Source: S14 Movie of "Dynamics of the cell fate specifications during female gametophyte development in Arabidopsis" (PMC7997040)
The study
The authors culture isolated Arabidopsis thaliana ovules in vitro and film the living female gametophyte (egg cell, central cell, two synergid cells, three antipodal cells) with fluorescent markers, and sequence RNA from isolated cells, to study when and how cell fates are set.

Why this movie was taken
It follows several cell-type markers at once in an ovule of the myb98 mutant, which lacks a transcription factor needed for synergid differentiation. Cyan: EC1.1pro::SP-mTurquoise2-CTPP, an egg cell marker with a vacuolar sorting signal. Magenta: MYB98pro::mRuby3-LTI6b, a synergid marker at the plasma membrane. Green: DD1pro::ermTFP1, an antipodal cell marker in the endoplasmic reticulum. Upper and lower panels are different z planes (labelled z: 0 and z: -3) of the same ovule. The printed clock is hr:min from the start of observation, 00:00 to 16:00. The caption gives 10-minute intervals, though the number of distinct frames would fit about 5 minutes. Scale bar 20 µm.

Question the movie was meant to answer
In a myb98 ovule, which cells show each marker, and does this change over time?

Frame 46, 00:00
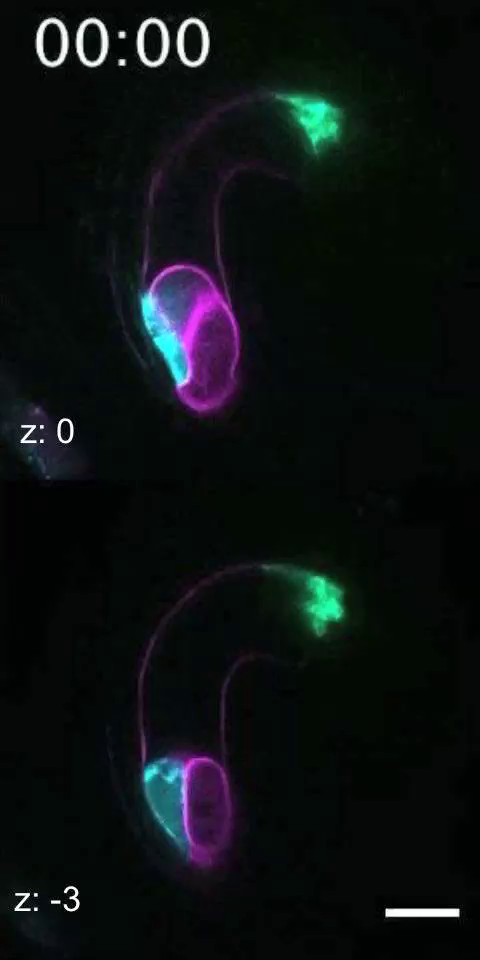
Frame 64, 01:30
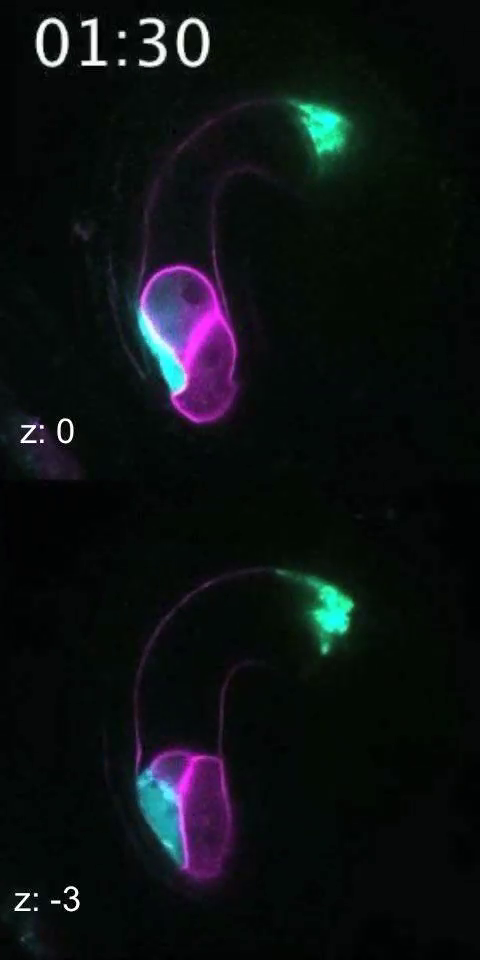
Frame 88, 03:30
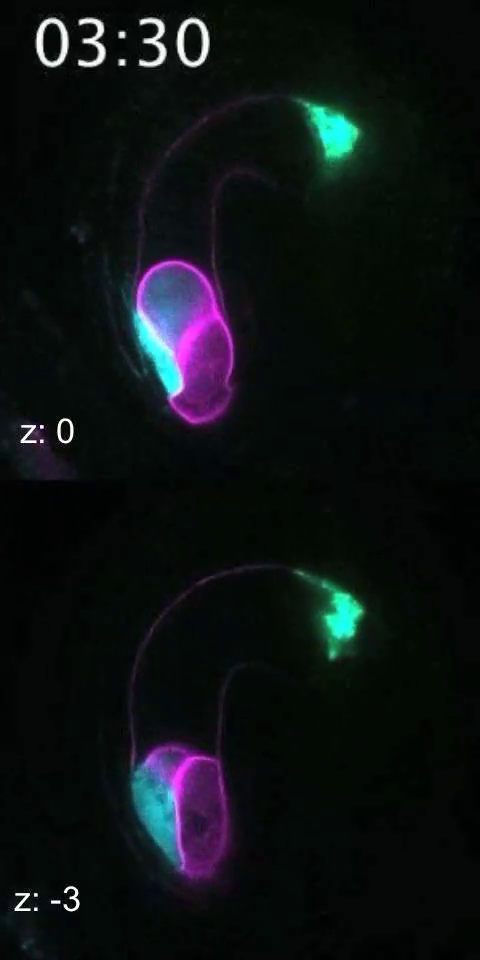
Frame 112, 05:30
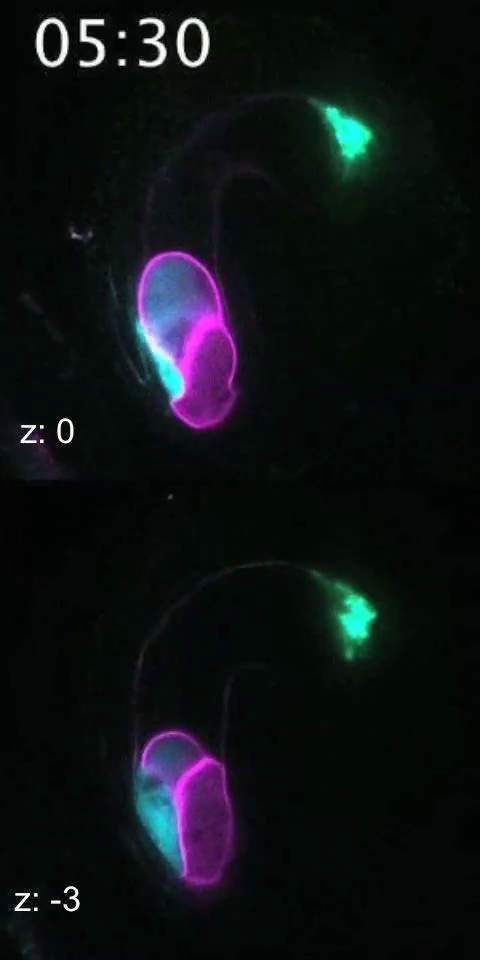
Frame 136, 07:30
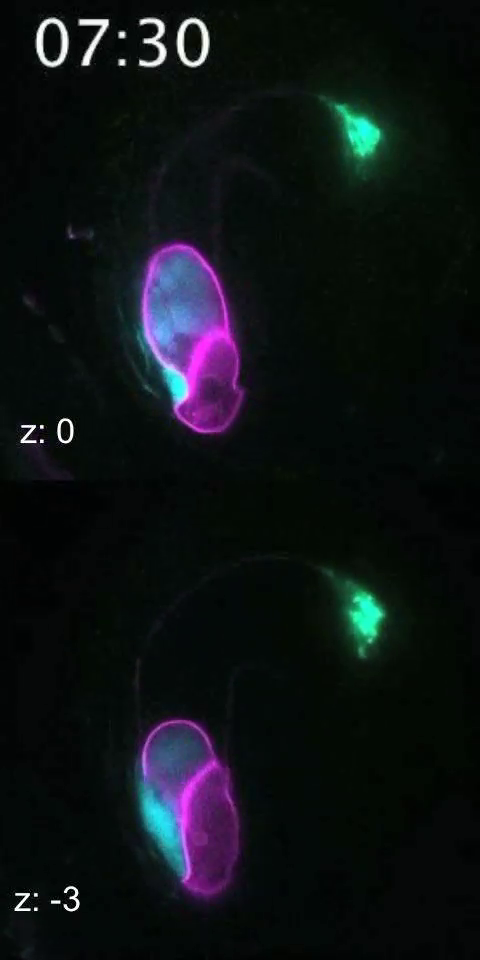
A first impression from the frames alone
Only one of two synergid-like sisters carries the egg marker, and it keeps both markers for 16 hours. Seen: the domed cell has EC1.1 signal inside a MYB98-labelled membrane from 00:00 to 16:00, while its neighbour has no clear EC1.1 at z: -3. The background says only that myb98 lacks a factor for synergid differentiation, so both cells should be equally free to change. Inference: loss of MYB98 permits partial egg-type expression, but a second input picks one cell. That input could be nuclear position at cellularization, timing, contact area or one-sided inhibition from the first converted cell. The long overlap suggests a stable mixed state, although old membrane reporter could persist after MYB98 promoter activity stops.

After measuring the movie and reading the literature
One of two myb98 synergids gains egg marker
In one filmed mutant plant ovule, one of the two synergid cells (the egg's helper cells) shows an egg-cell marker while keeping its own helper-cell marker and its twin does not, which is the result the source paper shows in a figure, counts and discusses.

The embryo sac normally holds one egg and two synergids, the cells that attract the pollen tube. The first reader noticed that in this myb98 ovule only one of two synergid-like cells carries the egg marker EC1.1, and keeps it with the synergid marker throughout. This is one of two cells in one ovule.

The pixels agree, with limits. At z: -3 the neighbour stays within 3.6 units of background in all 193 frames, while the domed cell holds 49-81 in all 127 frames from 05:30 to 16:00; the egg reads 102-183. At z: 0 the domed cell climbs from 32 to about 138 by 11:10. Its signal peaks inside the cell, ends at its membrane and grows as the egg leaves the plane. Three points are weaker. At 00:00 the signal grades away from the egg, which partly lies beneath; a dark body makes it secure from 01:30. A cyan pocket appears low at z: 0 after frame 208, which I assign to the domed cell because no membrane crosses the neck. And only two planes exist, with the neighbour measured at z: 0 only to frame 136.

Other movies help little with one-sidedness. Egg markers appear in myb98 synergids in 2 of 2 movies, but sisters cannot be told apart without labelled membranes. In wild-type S7, EC1.1 is seen by eye only in the egg.

The proposed second input is partly supported. Tested against independent chance, this movie's own marker (5 of 10 ovules) gives p = 0.52 and CDR1L2 (5/11/1) p = 0.18, neither supporting it; SBT4.13 (1/38/5 against 9/22/13 expected) gives p = 6e-7. Reviewers objected that the images for those two markers do not show single synergids. So an input beyond chance is likely for SBT4.13 in myb98 and not shown more widely. What it is was not tested, nor was the stability of the mixed state, since both reporters may outlive their promoters.

All of this is in the source paper. Fig 7E is this movie, labelled 'SY to EC'. The Discussion names the same ideas, inhibition by the first converted cell or talk between synergids, and an intermediary transcriptome. Figs 3 and 4 give the wild-type markers and the mobile nuclei. The nearest other paper opened, a review, describes amp1 conversion. What remains is a timing caveat: Fig 7E uses a plane the domed cell had barely reached at 0:00, while the other plane already shows cyan. The finding is real, already published, and low in novelty.

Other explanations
1. Each sister converts independently by chance: not excluded by this ovule, by EC1.1 (p = 0.52) or by CDR1L2 (p = 0.18); rejected only by the SBT4.13 counts; about 30%.
2. Spillover of egg fluorescence: about 3% for the whole movie (interior peak, own-membrane edge, dark bodies, rise as the egg leaves), about 40% as a contributor at 00:00.
3. Uptake of secreted reporter (SP-mTurquoise2) from the egg: against, the neighbour also abuts the egg at z: -3 and stays negative, and the wild-type synergid beside a bright egg is not visibly cyan; about 5%.
4. The neighbour also converts late (cyan pocket after frame 208): against, pocket continuous with the domed cell by eye and neighbour negative at z: -3; about 10%.
5. Markers overlap late only through reporter persistence: not testable here; about 50% for the later hours.

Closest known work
PMC7997040 (opened, source): same finding, same movie, with counts and the same hypotheses. Next nearest opened: PMC6013762 (review), which reports that amp1 synergids become functional egg cells, that the egg represses egg fate in synergids, and that ablation tests exist; differs in mutant, and myb98 conversion is not described in the passages I read. The amp1 figures of EC1.1 in both (19%) or one (26%) synergid are as quoted in the source paper; I did not open the original. PMC10200956 and PMC11013860 seen only as search results. Left as new: only the onset caveat for Fig 7E.

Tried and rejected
Spillover for the whole movie, late conversion of the neighbour, and repeated frames (consecutive differences alternate small and large, suggesting each time point is shown about twice or interpolated). My earlier expected counts for SBT4.13 were listed in the wrong order; the computed values are 9/22/13 none/one/two. Wild-type S7 box values are confounded by magenta nuclei, membrane and high background, so S7 was used by eye only. Five of six searches gave only the source paper or unrelated papers; the LACHESIS search added the review PMC6013762.

